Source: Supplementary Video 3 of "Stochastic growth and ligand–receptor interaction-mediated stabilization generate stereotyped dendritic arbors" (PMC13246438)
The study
The authors use live Caenorhabditis elegans to ask how a guidance receptor on the PVD sensory neuron, DMA-1 (a single-pass transmembrane adhesion molecule), and its extracellular ligands, such as SAX-7/L1CAM on skin cells, affect the dynamics and shape of the PVD dendrites. They film wild-type, receptor-mutant and ligand-mutant worms at the L3 and L4 larval stages.

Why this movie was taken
It is the receptor-null case at L3, a stage when the PVD arbor is still developing. The label reads dma-1(null) (L3 stage). Single greyscale panel; the signal is a fluorescent PVD label, but the exact marker is not stated for this movie. Worms were anaesthetised with levamisole under an agarose pad. Per the methods, each frame is a maximum projection of a 12-step spinning-disk z-stack (0.75 µm steps, ×40 oil), one every 90 s. The printed clock runs from 00:00 to 120:00, which with 81 frames fits min:s (2 h). Scale bar 5 µm. In the paper's PVD morphology images anterior is left and ventral is down.

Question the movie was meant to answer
How do PVD dendrites behave over time at the L3 stage in a worm lacking DMA-1?

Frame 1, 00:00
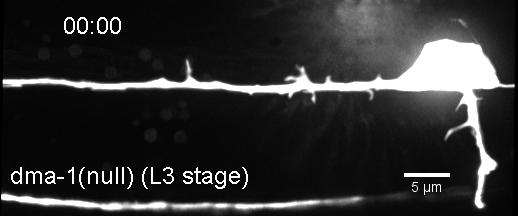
The neuron is PVD, a mechanosensory and nociceptive cell whose dendrites grow between the epidermis and its basement membrane. Its large soma sends a thick primary dendrite anteriorly and the start of a posterior one. The process descending ventrally from the soma is probably the axon, and the separate ventral neurite is probably its continuation in the ventral nerve cord, though the connection is not resolved here. A thin process about 4 µm long also rises from the soma's dorsal side; whether it is PVD's own is not shown.

In wild-type worms, secondary branches leave the primary at right angles during L3, then turn to form tertiary branches; quaternaries complete the "menorah" in L4. From other work, DMA-1 on the dendrite binds epidermal SAX-7/L1CAM and MNR-1 together with muscle-derived LECT-2, and drives actin assembly through HPO-30 and TIAM-1. The receptor can drive disordered outgrowth without ligand, whereas ligand binding stabilises branches (PMC12680191). A null therefore loses both jobs, and this movie asks what is left.

At the start, the primary dendrite is present and continuous, so its outgrowth did not require DMA-1. It carries only a few short protrusions, the longest about 2 µm, some clustered at one site, and none has become a long secondary or a menorah. The ventral process also bears short side branches. The neuron can therefore start protrusions without DMA-1, but one frame cannot tell whether they fail to extend, retract quickly, or are simply young.

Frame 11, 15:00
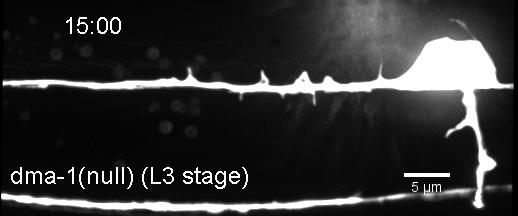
PVD keeps starting branches without DMA-1 but takes most of them back within minutes, so the short protrusions at the start are not simply young. The branched cluster near the soma shrinks to a stump within about 4.5 min; by 13:30 this stump encloses a small gap, and I will call it the looped site. Three protrusions appear farther anterior between 07:30 and 10:30, and all are gone by 15:00. By 12:00 new ones rise dorsally and ventrally elsewhere, including one of nearly 3 µm beside the soma that is already shorter at 15:00.

The longest initial protrusion, the anterior dorsal branch, shortens and puts out an arm that curves anteriorly back to the primary. The loop this makes has closed by 13:30. Such an arm probably turned without a foothold on the skin and merged with its parent.

Growth this quick suggests actin-driven filopodia, whose initiation does not need DMA-1. What may be missing is the ligand-bound adhesion that stabilises them, though wild-type branches also retract and this movie has no comparison. The primary and the hooked branch on the ventral process persist, so retraction is selective.

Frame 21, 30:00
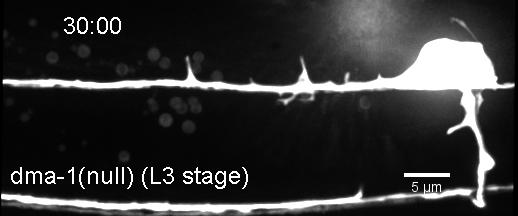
PVD's branches now reach farther without DMA-1, but much of the length gained is soon lost, so some elongation survives loss of the receptor and holding the gain is a weak step. The anterior dorsal branch, the longest one at the start, shoots from about 1.5 to nearly 4 µm between 19:30 and 21:00, at 1.5 µm/min or more, then falls back to about 3 µm by 25:30. Another, farther anterior, starts near 19:30, reaches about 2 µm and is lost by 28:30. A posterior filament beside the soma stands from 24:00 to 27:00, then is gone. The looped site sends out a roughly 3 µm spike between 25:30 and 27:00, still present at 30:00. Both sites grew from retained stumps, so stumps can evidently regrow, probably through renewed actin assembly.

Ventrally, two branches turn anteriorly only about 1 µm from the primary. One runs parallel to it, longest at 27:00 before shortening; the other extends toward its neighbour's base, nearly closing a gap by 30:00. Turning therefore does not require DMA-1, but its position is unlike wild-type tertiaries, which align with SAX-7 stripes farther out. These tips probably lack that cue and wander, or follow the primary itself. No stable secondary has formed.

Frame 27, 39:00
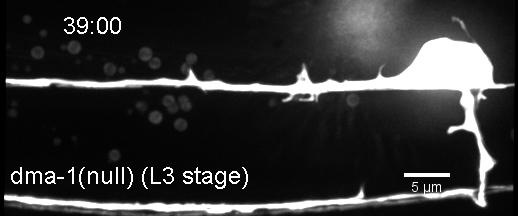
PVD starts thin filaments around the soma and loses them at very different speeds. Just below the soma, where a filament stood at 24:00, the ventral process again sends one posteriorly: it gains about 2.4 µm within one 90 s interval (by 33:00), then shortens steadily to under 1 µm by 39:00. Two finer filaments on the soma, one dorsal at 33:00 and one posterior at 34:30, are mostly gone one frame later. The cell body itself can therefore start protrusions, which probably form by bursts of actin polymerisation; why they fail is not shown. The thin process on the soma's dorsal side has stood since 00:00, so not every fine process here is short-lived.

The hooked branch extends an offshoot toward its parent shaft at 34:30. Two facing stubs remain at 36:00, and both vanish by 39:00, perhaps a brief bridge that broke.

Along the primary, the anterior dorsal branch falls from 3 to just over 1 µm, while one nearer the soma rises to about 2 µm by 37:30, then shortens. The two ventral branches now appear almost or fully joined parallel to the primary, although a projection cannot prove fusion. Self-contact may prolong survival here, but the dendrite still makes no lasting outward gain.

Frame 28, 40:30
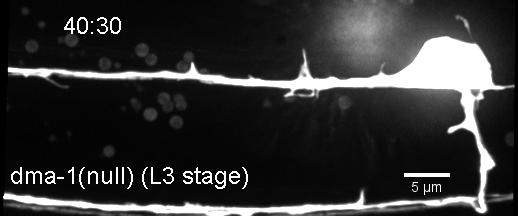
PVD starts another long, thin branch without DMA-1, this time far out on the anterior primary dendrite. A filament of about 2.6 µm appears on its ventral side within one 90 s interval, averaging at least 1.7 µm/min if all of it is new. The worm shifts in the same interval, so the rate is less secure than the earlier burst on the ventral process, although a movement of about 1 µm is unlikely to uncover a whole branch. Outgrowth is therefore probably not confined to the soma region. The filament is much thinner and dimmer than its parent, suggesting an actin-filled filopodium. It leaves obliquely toward the soma, and its tip bends nearly parallel to the primary about 1 µm away, again well short of where wild-type tertiaries normally form.

The looped site also lengthens its dorsal spike by about 1 µm, in line with retained stumps serving as sites for renewed assembly. The filament beside the soma remains a stub under 1 µm, while the anterior dorsal stump and the ventral parallel branch hold. Initiation and loss thus occur together, probably under local control; whether the new filament lasts is not yet known.

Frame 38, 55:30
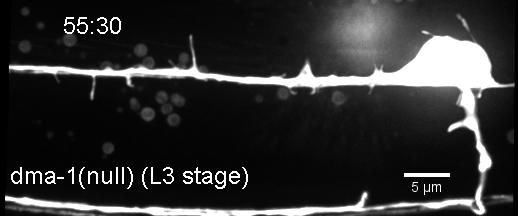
PVD opens a previously quiet stretch of anterior primary dendrite to branching, yet mostly reabsorbs what it builds there. A dorsal filament appears by 43:30, meets a neighbouring protrusion to enclose a small loop by 48:00, then settles into a low bump by 55:30, perhaps by zippering onto the primary. Opposite it, a ventral branch turns at a right angle about 1 µm out and sends an arm of roughly 2 µm toward the soma, which shrinks to a hook by 55:30. Turning without DMA-1 thus recurs, but again too close in and without lasting hold.

The anterior dorsal stump, about 1.4 µm at 52:30, shoots to about 4 µm within one 90 s interval (by 54:00), regaining its earlier peak and strengthening the idea that stumps are reusable growth sites. The ventral process throws out a posterior filament of about 3.3 µm by 51:00, which is less than half that by 52:30 and gone by 54:00, so withdrawal can be nearly as quick as growth. A ventral filament on the anterior primary lengthens from a stub to about 2.6 µm, while the far anterior one from 40:30 has largely withdrawn.

The ventral parallel bridge at the looped site opens at 49:30, looks thinly joined again at 52:30, and is open from 54:00. Such parting and rejoining suggests loose contact between tips rather than lasting fusion.

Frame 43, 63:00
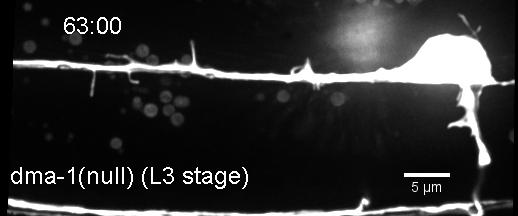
PVD now makes its longest branch so far on the primary without DMA-1, then gives the gain back. The ventral filament on the anterior primary doubles from about 2.7 to 5 µm within 90 s, at 1.6 µm/min or more, then shortens to about its starting length over 6 min, at about 0.4 µm/min. Here withdrawal is several times slower than growth, unlike the abrupt loss on the ventral process just before. The anterior dorsal spike shrinks slowly too, from about 4 to under 3 µm. Outward distance alone does not secure a branch, probably because the shaft lacks ligand-bound adhesion.

The neighbouring hook regrows its arm toward the soma to about 1.7 µm by 61:30, then shrinks again. Opposite it, the low bump sends out a filament of about 3 µm between 61:30 and 63:00, which turns anteriorly about 1 µm from the primary, so even reabsorbed sites can be reused. The far anterior filament shortens away, leaving a small loop probably flattened onto the primary.

The ventral process fades just above the nerve cord; thinning or drift out of the stack could explain this.

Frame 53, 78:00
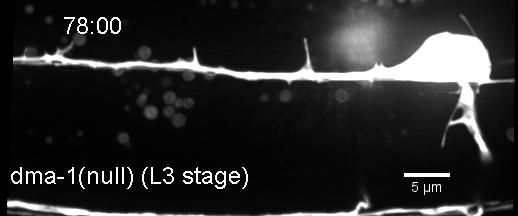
PVD clears a whole set of anterior branches and moves its growth elsewhere, so turnover without DMA-1 redistributes branches rather than accumulating them. The 5 µm ventral filament, already shortened to 2.7 µm, withdraws through about 1.2 µm at 70:30 and is gone by 73:30. The hook beside it is lost by 66:00, and the dorsal arm that ran along the primary by 70:30. A ventral filament near the looped site stands at about 2.4 µm at 66:00 and is a stub 90 s later. Reaching far and turning both fail to secure a branch.

On the ventral process, a thin, straight filament appears by 72:00 that runs from the upper shaft past the tip of the hooked branch, extending about 4 µm beyond it by 73:30 and under 3 µm by 78:00. Probably one filament grew down and touched the hook, though growth both ways from the hook is possible. With the shaft it encloses a gap that lasts to 78:00, longer than the earlier brief bridge; contact or fusion may be supporting it.

The looped site has lost its loop, but its dorsal stump doubles to nearly 4 µm after 75:00, again reusing an old site, probably through renewed actin assembly. Farther anterior, a new forked branch extends obliquely toward the soma.

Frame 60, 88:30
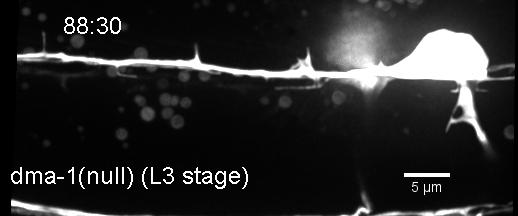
PVD now makes its fastest clear extension along the primary without DMA-1, and it runs alongside rather than outward. At the posterior side of the looped site, a ventral hook of about 1 µm at 85:30 becomes an anterior arm about 5 µm long by 87:00, extending at about 3 µm/min and holding at 88:30. It lies only about 1 µm from the primary, as does a new, shorter arm farther anterior that points toward the soma, so misplaced turning recurs.

The ventral process sends a similarly long filament anteriorly by 79:30, but nearly half is lost by 81:00, about 1.6 µm/min, so this withdrawal is as quick as much of the growth seen here.

The looped site's dorsal spike shortens yet sprouts side arms from 81:00; one bends back to the primary, apparently rebuilding a small loop. The gap on the ventral process persists while its ventral filament shrinks, again suggesting that self-contact prolongs survival.

The brightening beside the soma is diffuse, and from 81:00 a faint, blurred second line with its own side branch appears just ventral to the anterior primary. Both are probably the opposite-side PVD coming toward focus rather than new dendrite.

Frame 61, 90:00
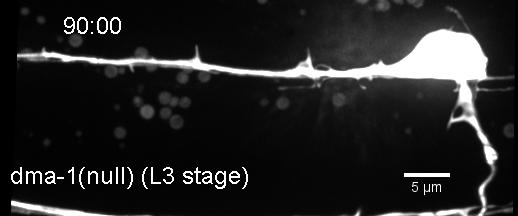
PVD's ventral process now runs unbroken from the soma into the nerve cord, strengthening its identification as the axon. The roughly 6 µm newly visible stretch, with a swelling along it, probably moved back into the imaged depth. The diffuse glow beside the soma and the faint second line near the anterior primary vanish in the same interval, so a focus or posture shift is likelier than axon growth. That supports drift as the cause of the earlier fading. The glow and line were probably the opposite-side PVD, because together they resembled a soma with a dendrite and a faint ventral trail toward the cord.

The thin dorsal process on the soma, present from 00:00 and faded by 88:30, also returns at about its former length, so it had left focus and not retracted.

The same shift makes new filaments harder to judge. A small loop just posterior to the looped site could be newly grown or newly in focus. A posterior arm near the axon's base reaches at least 3.5 µm, up from about 1 µm.

Farther anterior, a dorsal spike drops from over 2 µm to a stump and the soma-pointing arm becomes a stub, probably rapid withdrawal. The long arm beside the primary persists but dims.

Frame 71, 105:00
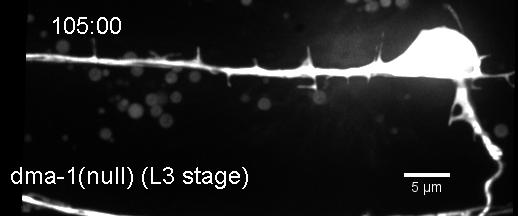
PVD shows how self-contact can erase a branch as well as prolong it. By 94:30 the probable axon has a new side filament that leaves and rejoins it, enclosing a gap; this narrows through 103:30 and is closed by 105:00, as if the filament zippered onto its parent. A similar arc on the ventral side of the primary near the soma encloses a gap at 99:00 and comes apart within 3 min. The older gap on the axon stays open, now for at least 33 min, so contact has more than one outcome.

Outgrowth still fails to hold without DMA-1. Beside the soma, a dorsal bump becomes a thin filament of nearly 3 µm by 97:30 and about 5 µm by 99:00, matching the earlier maximum on the primary, then falls to about 3 µm by 105:00. A ventral filament at the looped site reaches about 4 µm from the primary by 96:00 but loses more than half of that between 97:30 and 99:00, while the arm running alongside shrinks from about 4 to 2 µm. The posterior arm near the axon's base also withdraws.

New filaments rise far anteriorly and from the soma, so initiation continues. The axon remains visible, supporting a lasting focus shift.

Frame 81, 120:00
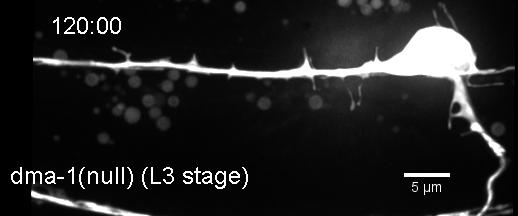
PVD ends two hours without DMA-1 still growing and losing branches, with no stable secondary or menorah along the imaged primary. The stub near the axon's base surges from about 1 to 4 µm between 114:00 and 115:30, reaches at least 5 µm at 117:00 and is back near 4 µm at 120:00, running beside the posterior primary, again a misplaced course. Ventral filaments near the soma appear by 115:30, and one reaches about 3.5 µm with a swollen tip. Elsewhere, the arm alongside the primary vanishes, and a dorsal filament that had stood far anteriorly since 99:00 shrinks to almost nothing by 115:30. Next to the anterior dorsal stump, a dorsal arm touches the stump to form an arch at 115:30, then parts from it by 117:00.

The axon also separates brief contact from lasting contact: a new side filament meets the hanging one at 117:00, enclosing a second gap, but the two have parted by 118:30. The older gap has lasted at least 48 min, so fusion or firmer adhesion is likelier there.

Initiation, extension and turning thus continue without DMA-1, probably by actin assembly. What PVD lacks is probably both the outgrowth drive the receptor gives without ligand and ligand-guided anchoring, although separating these requires the wild-type and ligand-mutant movies.

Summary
PVD builds its dendrite by pushing out thin filaments, probably by actin assembly, and anchoring some of them to the skin. Without DMA-1, the primary dendrite is present and persists, and filaments keep forming, but gains are rarely held. Early protrusions disappear within minutes (00:00 to 15:00). Later ones gain 2.4 to 4.5 µm within one 90 s interval (33:00, 57:00, 87:00), and the longest on the primary, about 5 µm, fell to 2.7 µm by 63:00 and was gone by 73:30. Withdrawal is sometimes slow (57:00 to 63:00) and sometimes nearly as quick as growth (51:00 to 54:00, 79:30 to 81:00, 97:30 to 99:00). Some filaments turn, but only about 1 µm from the primary (39:00, 63:00, 88:30). The soma and probable axon also sprout. Growth moves between regions without accumulating: at 120:00 new filaments stand near the soma, yet no stable secondary or menorah has formed. Shifts of the worm or focus near 40:30 and 90:00 make some appearances uncertain.

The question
At L3, PVD dendrites lacking DMA-1 remain highly dynamic: they initiate, extend, turn and retract throughout two hours, but do not build a lasting outward arbor. The movie answers this clearly for this one neuron. In the study's wild-type L3 movie, a new secondary gained about 4 µm in one interval, kept extending, formed a T and stayed. Growth bursts can thus be of similar size, and retention is the plainest difference, though this compares one worm with one. What DMA-1 contributes is only partly answered. Ligand-free receptor can drive outgrowth and ligand binding stabilises (PMC12680191); in the study's L3 movie of a receptor lacking its LRR domain, longer branches form and some last. The null therefore probably loses outgrowth drive as well as anchoring. Initiation frequency was not compared, and actin and ligands are not labelled.

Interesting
First, branch sites are reused. The anterior dorsal stump and the looped site stay about 12 µm apart and never fully disappear while their spikes come and go. Retained actin regulators or a local anchor could mark them. I am fairly sure of the reuse, not the cause; co-imaging actin, TIAM-1 and HPO-30, or ablating a stump, would test it.

Second, self-contact has different outcomes. The axon's gap lasts at least 48 min (72:00 to 120:00), while other contacts part or close. In wild type, sister tertiaries normally retract on contact, partly through UNC-6/Netrin (PMC6605669), so the lasting contact is the unusual one; fusion or adhesion could explain it. I am moderately sure of the contacts, as projection can mislead. Photobleaching across a junction, electron microscopy and loss of UNC-6 or of the fusogens EFF-1 or AFF-1 would help.

Third, several arms run parallel to the primary at about 1 µm (39:00, 88:30, and posteriorly at 120:00). Similar close arms appear in the study's LRR-lacking and sax-7 movies, so they are not peculiar to losing the whole receptor. Another receptor, or a tissue edge, may guide them. I am moderately sure the spacing is real; double mutants and labelled epidermis and muscle could test it.

